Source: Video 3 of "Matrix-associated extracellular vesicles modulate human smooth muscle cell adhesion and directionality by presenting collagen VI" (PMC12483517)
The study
The authors grow primary human aortic vascular smooth muscle cells on different matrix proteins and test what controls their release of small extracellular vesicles, including the part played by the actin cytoskeleton, and how the vesicles affect the cells.

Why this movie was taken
It is one of several live recordings of CD63 compartments and the actin machinery. Living cells were co-transfected with CD63-RFP (red; a membrane protein used to mark multivesicular bodies, the endosomes that can give rise to small vesicles) and Myo10-GFP (green; Myosin-10, used as a marker of filopodia), and filmed about 24 h later by spinning-disk confocal microscopy. No drug treatment is mentioned. The methods describe fibronectin-coated glass dishes for live imaging. Single two-colour panel. Scale bar 5 µm in the video caption (10 µm in the matching figure legend). The frame interval is unsure: the methods give 1 min, but the figure shows stills at 6 s and 7 s. No clock is printed.

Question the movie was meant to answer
Where are the CD63 compartments relative to filopodia, and do they move there and, if so, in which direction?

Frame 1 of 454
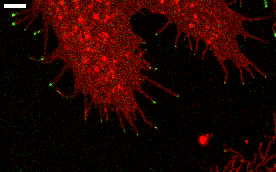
This aortic smooth muscle cell is extending two broad lobes over what is probably fibronectin, each fringed with filopodia, the thin actin-bundle protrusions that cells use to probe and grip matrix. Myosin-10 is a motor that walks toward the barbed ends of actin filaments, which lie at the filopodial tip. It is concentrated there now, capping many of the shafts, so these look like genuine filopodia rather than only trailing retraction fibres.

CD63 is a tetraspanin that cycles between late endosomes and the plasma membrane. Its bright spots, scattered through both lobes, are probably multivesicular bodies, though CD63 also marks lysosomes. Multivesicular bodies can fuse with the plasma membrane and release their internal vesicles. They usually travel long distances on microtubules, while actin near the cell edge can capture, carry or block them. The fainter CD63 over the cell body and along the filopodia probably reflects the surface pool, so a labelled shaft does not by itself mean an endosome is inside.

At this moment most distinct CD63 compartments sit in the cell body, some close to filopodial bases. The movie can test whether any enter the shafts, and whether they move toward the tip or back; one frame gives no direction. A bright CD63-positive body lies outside the lobes, its origin unclear.

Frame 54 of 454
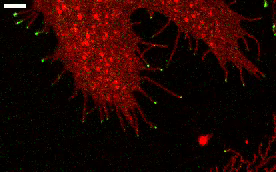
The cell is remodelling its filopodia while both lobes stay almost in place, so it is probing its surroundings more than advancing. Along the side of the larger lobe facing the cleft, short stubs have grown into several long shafts, some crossing, and the smaller lobe has lengthened a filopodium into the same gap. Several of these carry Myosin-10 at their tips, consistent with continued actin assembly there.

On the opposite flank, one long shaft has disappeared and a curved one has withdrawn to a stub. A neighbour has lost its bright Myosin-10 cap, perhaps because its tip complex is disassembling. Other filopodia near the lobe's end hardly move, probably because they are adhered to matrix. The branched CD63-positive strands outside the lobes also stay put, more like retraction fibres or another cell's remnants.

CD63 compartments have rearranged within the lobes, and some lie near filopodial bases. None can be followed convincingly into a shaft, so their direction remains unresolved.

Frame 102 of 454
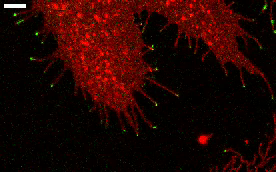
The cell is converting some probing into small local advances. Late in the interval, the larger lobe's cleft margin creeps outward around its filopodia. Their exposed shafts have shortened, some partly because membrane filled in around their bases. That would fit branched-actin growth between filopodial bundles, though actin itself is unlabelled. At the smaller lobe's end, a filopodium has lengthened progressively into a long curved process.

Turnover continues elsewhere: the long shaft reaching from the smaller lobe into the cleft stayed extended, then withdrew quickly just past midway. On the larger lobe's outer flank, one filopodium's Myosin-10 cap faded, then brightened as the shaft re-extended, consistent with a tip complex re-forming as actin assembly resumed.

CD63 now marks spots within filopodia. The longest-lasting sits in the broad lower shaft of a filopodium at the larger lobe's end from frame 54 to about 99, shifting outward by only about 1 µm before holding. It may be an endosome parked there, though converging shafts could stack surface membrane. Other spots appear briefly near the outer-flank tip and beside Myosin-10 on the short cleft-side shafts. None shows a traceable run.

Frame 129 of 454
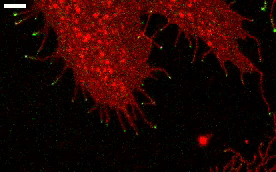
The cell is closing part of the cleft by filling in membrane around filopodia, strengthening the earlier reading of local advance. The larger lobe's margin rose into a point behind a Myosin-10-capped filopodium, then the neighbouring hollows filled to leave a smoother edge, as expected if branched actin pushes a veil between bundles. Higher in the cleft, filopodia from the smaller lobe's side now reach this margin, and one Myosin-10-marked tip lies within the larger lobe's outline; they may touch or merely overlap.

Just below, a long shaft shortened abruptly early on, while a new curved one later grew nearby. Another shaft's end became hooked and its Myosin-10 shifted back toward the lobe, so the tip probably lost its grip and folded, though a side branch is possible. The smaller lobe's terminal process kept lengthening as its broad base thinned.

One CD63 spot beside a short cleft-side shaft stays near that shaft's base as the margin advances around it, so membrane overtakes it rather than the spot travelling. The higher spot is lost. Most compartments still shuffle within the lobes, with no traceable run along a filopodium.

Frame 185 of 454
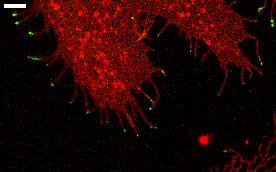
The cell has returned from local advance to probing: the cleft-side margin holds roughly steady while its filopodia turn over. The smaller lobe's long terminal process loses its distant tip at the start, dims, then reappears swung under the lobe before collapsing to a pointed stump. Its far end probably lost a temporary grip and swung free, partly out of focus. A nearby filopodium about doubles in length, Myosin-10 at its tip, then stalls. On the larger lobe, another shoots far into the cleft and collapses to a stub late on. Higher up, one shaft from the smaller lobe now ends free, so that apparent contact did not last, while another Myosin-10-marked tip stays over the larger lobe, perhaps adhered to it.

The hooked filopodium straightens, with Myosin-10 spread along its shaft before gathering near the end, favouring a reversible fold over a stable side branch. On the outer flank, Myosin-10 instead slips back from a tip, perhaps carried by retrograde actin flow.

A distinct CD63 spot, about twice as bright as the shaft, sits at the straightened filopodium's base from about frame 170. It stays put there, as if held by cortical actin.

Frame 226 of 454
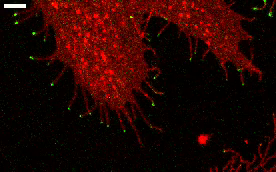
The cell is still probing, and a CD63 compartment now moves outward along one filopodium. The bright spot held at the base of the straightened filopodium stays there until about frame 196. Over the next three recorded images it shifts up the shaft by about 1.9 µm, taking the bar as 5 µm, and by frame 207 the base is empty. The filopodium's Myosin-10 cap stays in place, so the spot moves relative to the tip rather than being carried by elongation. It probably is an endosome, since it is about twice as bright as the shaft, though a moving surface patch is possible. Myosin-10 is not visibly enriched on it, so what drives it is unknown. It then dims, and a spot brightens slightly farther out at the end, perhaps the same one.

The longest filopodia prove short-lived. At the larger lobe's end, one lengthens with Myosin-10 at its tip, then shortens abruptly late as that cap is lost. The smaller lobe's downward shaft holds its length for about half the interval before withdrawing, and a filopodium on that lobe's outer side bends back into a loop and mostly disappears. The larger lobe's cleft margin retreats slightly. On its outer flank, the slipped Myosin-10 gathers at the tip again, so that slippage was reversible.

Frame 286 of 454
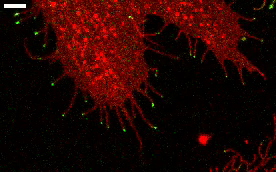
The cell is still probing rather than advancing, and the longest filopodium shows that retraction need not end a protrusion's life. At the larger lobe's end it quickly extends well past its former length, with Myosin-10 back at its tip, pulls back, regrows and shortens again, as expected if tip assembly alternates with retrograde flow; bending out of focus could add to this.

In the cleft, one filopodium lengthens steadily with Myosin-10 near its end. Above it, a new shaft from the larger lobe meets one from the smaller lobe, touching or overlapping. A Myosin-10-tipped shaft still lies across the larger lobe here, and CD63 is bright where it meets the margin and other shafts, more likely stacked membrane than an endosome. On the outer flank, another filopodium grows and then curls backward, leaving Myosin-10 partway along it, probably after its tip lost grip.

The CD63 spot that moved out along the lower filopodium fades early without going farther. At the smaller lobe's tapered end, a very bright CD63 spot stretches outward, and a dimmer one then sits in the narrow process as that process re-extends. This could be an endosome carried out with the growing process, or membrane gathered by its earlier fold.

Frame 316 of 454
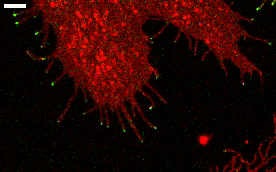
The cell is again turning probing into local advance along the cleft. The larger lobe's long cleft filopodium first retracts, regrows quickly with Myosin-10 at its tip, then collapses late. The margin then bulges outward where it and its neighbours stood, probably because branched actin filled in around their bases. Higher up, the Myosin-10-tipped shaft lying across the larger lobe disappears, ending a long-held contact or overlap. The smaller lobe's shaft now reaches this margin, touching or overlapping it, while that lobe's tapered end narrows and draws back late.

At the larger lobe's end, the longest filopodium extends once more, shortens abruptly, then holds. Myosin-10 appears partway along it where a short neighbour folds across, so this may be the neighbour's tip; the longest filopodium's own cap returns at the end. The curled outer-flank filopodium tightens before shortening and opening.

Below the cleft, a filopodium hooks, and CD63 signal increasingly overlaps Myosin-10 at its tip. Folded surface membrane could explain this as well as an endosome. A CD63 spot also brightens on its shaft where a side shaft lands, so overlap may produce it. The small spot in the smaller lobe's process stays put. No run along a shaft is seen.

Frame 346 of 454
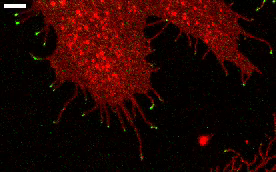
The cell now advances on the larger lobe's outer flank. Late in the interval, its margin spreads toward the curled filopodium and over the bases of those below, burying one and leaving another as a stub, as expected if branched actin fills in between bundles. The new edge carries diffuse CD63 but no obvious bright compartments, so endosomes have not visibly followed the membrane there.

At that lobe's end, the longest filopodium regrows, pauses, then surges, its Myosin-10 cap dimming midway and returning with the surge. On the cleft side, a filopodium lengthens and bows back toward the margin, then collapses. Above it, Myosin-10 appears where an upper shaft meets the smaller lobe, suggesting that this shaft's tip, grown from the larger lobe, touches or overlaps it. Two terminal filopodia of the smaller lobe converge after one folds.

In the hooked filopodium, Myosin-10 persists while its CD63 overlap fades, weakening the endosome reading. Central CD63 clusters only shuffle, and no spot is seen repeating the earlier outward run.

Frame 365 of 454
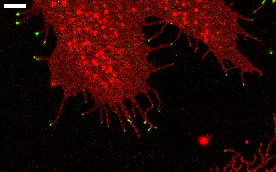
The cell continues to advance on the larger lobe's outer flank, where membrane overtakes the stub's Myosin-10-capped tip and covers the base of the long filopodium below. The stub's Myosin-10 fades as the edge reaches it, as expected if its bundle is absorbed into a branched-actin veil. CD63 remains bright at that corner, but no compartment is seen arriving, so folded surface membrane is as likely as an endosome.

Probing resumes in the cleft: two short protrusions grow steadily into long filopodia, the upper with Myosin-10 at its tip. At the lobe's end, the longest filopodium shortens, largely holds, then shortens again. Its tip cap is lost early, and Myosin-10 appears abruptly partway down the shaft only at the end. Retrograde flow could bring it there, but no movement from the tip is seen, and an overlapping neighbour is possible.

Late on, the smaller lobe's outer filopodium appears to end short of its Myosin-10 spot, which stays in place. The tip may have stayed adhered and broken off, or the connecting shaft may be too thin or out of focus. Central CD63 clusters regroup without entering filopodia.

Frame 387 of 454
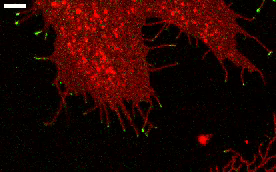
The cell gives up its advance on the larger lobe's outer flank. The membrane that had overtaken the stub thins and draws back, first narrowing the corner into a thin process, then opening a gap behind it. The veil was therefore temporary, probably because branched-actin support or adhesion failed. The exposed process angles across to the long filopodium below and briefly carries overlapping Myosin-10 and CD63 near its far end. That spot is gone by the end and shows no traceable path, so it may be a tip complex in crowded membrane rather than an endosome. The long filopodium itself loses its Myosin-10 cap only late, as its end bends.

At the lobe's end, Myosin-10 returns to the longest filopodium's tip without clear regrowth, so motor gathering and elongation are not strictly coupled. The two cleft filopodia largely persist.

The smaller lobe's outer shaft again reaches its Myosin-10 spot, weakening the earlier suggestion of breakage, though regrowth to an adhered remnant is possible. Central CD63 clusters only shuffle.

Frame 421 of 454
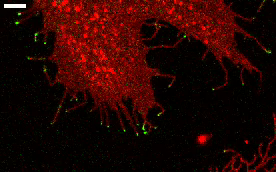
The cell is probing again, and several filopodia now grow or pivot and then kink, probably because tips lose adhesion or meet resistance while their shafts keep assembling or are pulled back. In the cleft, the upper filopodium lengthens late and bends toward the smaller lobe, where Myosin-10 marks its end, touching or overlapping the margin. The lower one swings round, its base widening into a membrane wedge, then hooks. The smaller lobe's downward shaft lengthens sideways.

On the outer flank, the process left by the failed veil separates from the long filopodium and swings outward, carrying Myosin-10 at its tip, so a retreating edge can leave a renewed filopodium. The long filopodium straightens and regains Myosin-10, making its earlier cap loss reversible. At the lobe's end, membrane fills one gap between shafts, consistent with local branched-actin growth, and Myosin-10 stays bright where several tips converge.

Central CD63 clusters regroup, but none traceably enters a filopodium in this interval.

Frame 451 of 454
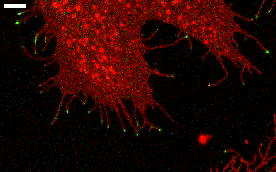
The cell briefly advances, then resumes probing. Early on, membrane on the larger lobe's outer flank engulfs the renewed process whose Myosin-10 cap had swung outward. The motor's signal persists inside the new margin, then fades, as expected if the bundle merges into a branched-actin veil. The edge later draws back slightly, exposing two shafts with weak tip Myosin-10. Just above, a capped filopodium lengthens and curves as its cap dims, so growth does not require a bright cap here.

Several kinks prove reversible. The lower cleft filopodium straightens quickly, and the hooked one at the lobe's corner opens, then lengthens steadily while losing its cap. The upper cleft shaft straightens with its Myosin-10-marked end still at the smaller lobe, favouring a held contact, perhaps under tension, over chance overlap. Higher up, crossing shafts separate.

CD63 clusters keep regrouping centrally. A faint spot near a short outer shaft cannot be followed, so this last interval adds no second clear run along a filopodium.

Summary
The smooth muscle cell keeps its two lobes nearly in place while continually rebuilding the filopodia around them. Myosin-10 marks many tips, where known barbed-end assembly probably competes with retrograde actin flow. The frame interval is uncertain and each recorded image is held for about three or four frames (about 122 distinct images), so times are frame numbers. Early on, filopodia lengthen into the cleft between the lobes (frames 1–54), and the larger lobe's margin later fills in around their bases (about 95–129), probably through branched-actin growth. That edge then steadies and partly retreats (129–226). The longest filopodium at the lobe's end repeatedly extends and shortens (185–365). On the outer flank, membrane spreads over filopodial bases (late in 316–346, to 365), withdraws (365–387), then briefly advances and partly retreats again (421–451). Hooks and curls often straighten, so many reflect reversible loss of grip or bending; twisting and buckling of the actin shaft, known in other cells (PMC8960877), could contribute. Throughout, most bright CD63 compartments, probably multivesicular bodies or lysosomes, shuffle in the lobes, while fainter CD63, probably surface membrane, outlines the filopodia.

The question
Most distinct CD63 compartments stay in the lobes, some near filopodial bases, but the movie shows one clear outward movement along a filopodium. A bright spot waits at a filopodial base (about 170–196), then moves up the shaft in three successive recorded images (196–207). It covers about 1.9 µm if the bar is 5 µm, or twice that if 10 µm, while the Myosin-10 tip stays in place. It then dims; a spot slightly farther out at 226 may be the same one. Confidence is good for outward movement and moderate that this is an endosome rather than a surface patch. Arrival at the tip and release are not seen. If the figure's 6 s and 7 s are playback times at 30 frames per second, they would fall near frames 180 and 210, around this run, but that is a guess. Weaker candidates are a spot in a lobe-end shaft (54–99), which mostly stays put, and one in the smaller lobe's terminal process (245–312), which may be carried out with the growing process; overlapping or folded membrane could explain either. CD63 overlap with Myosin-10 at a hooked tip around 316 is equally ambiguous. No convincing inward run is seen. One clear run cannot show how common this is, and fast or dim transport could have been missed.

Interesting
1. Myosin-10 and elongation are only loosely coupled. Caps slip back and return (129–226), one returns without clear regrowth (365–387), and another filopodium lengthens while its cap dims (421–451). In U2OS cells, Myosin-10 accumulates during growth, stops accumulating when retraction begins, and slows filopodia when abundant (PMC11527427), so a bright cap need not mean fast growth. Confidence is moderate, because focus and crossing filopodia affect brightness. Test with volumetric imaging of Myosin-10, actin and a tip polymerase such as VASP.

2. Filopodia may template reversible veils. Membrane fills between shafts, then withdraws and leaves a process that renews its Myosin-10 cap (346–421). In fibroblasts on fibronectin, such cycles help filopodial shaft adhesions mature (PMC4167701). Confidence is good for the sequence, low for the mechanism. Test by labelling actin and adhesions and inhibiting Arp2/3.

3. CD63-positive strands and a bright body outside the lobes largely persist (1–451). They could be retraction fibres or deposited membrane, or belong to a neighbouring cell. Confidence in their origin is low. Test with wide-field tracking from before deposition, a migrasome marker such as TSPAN4, and correlative electron microscopy.

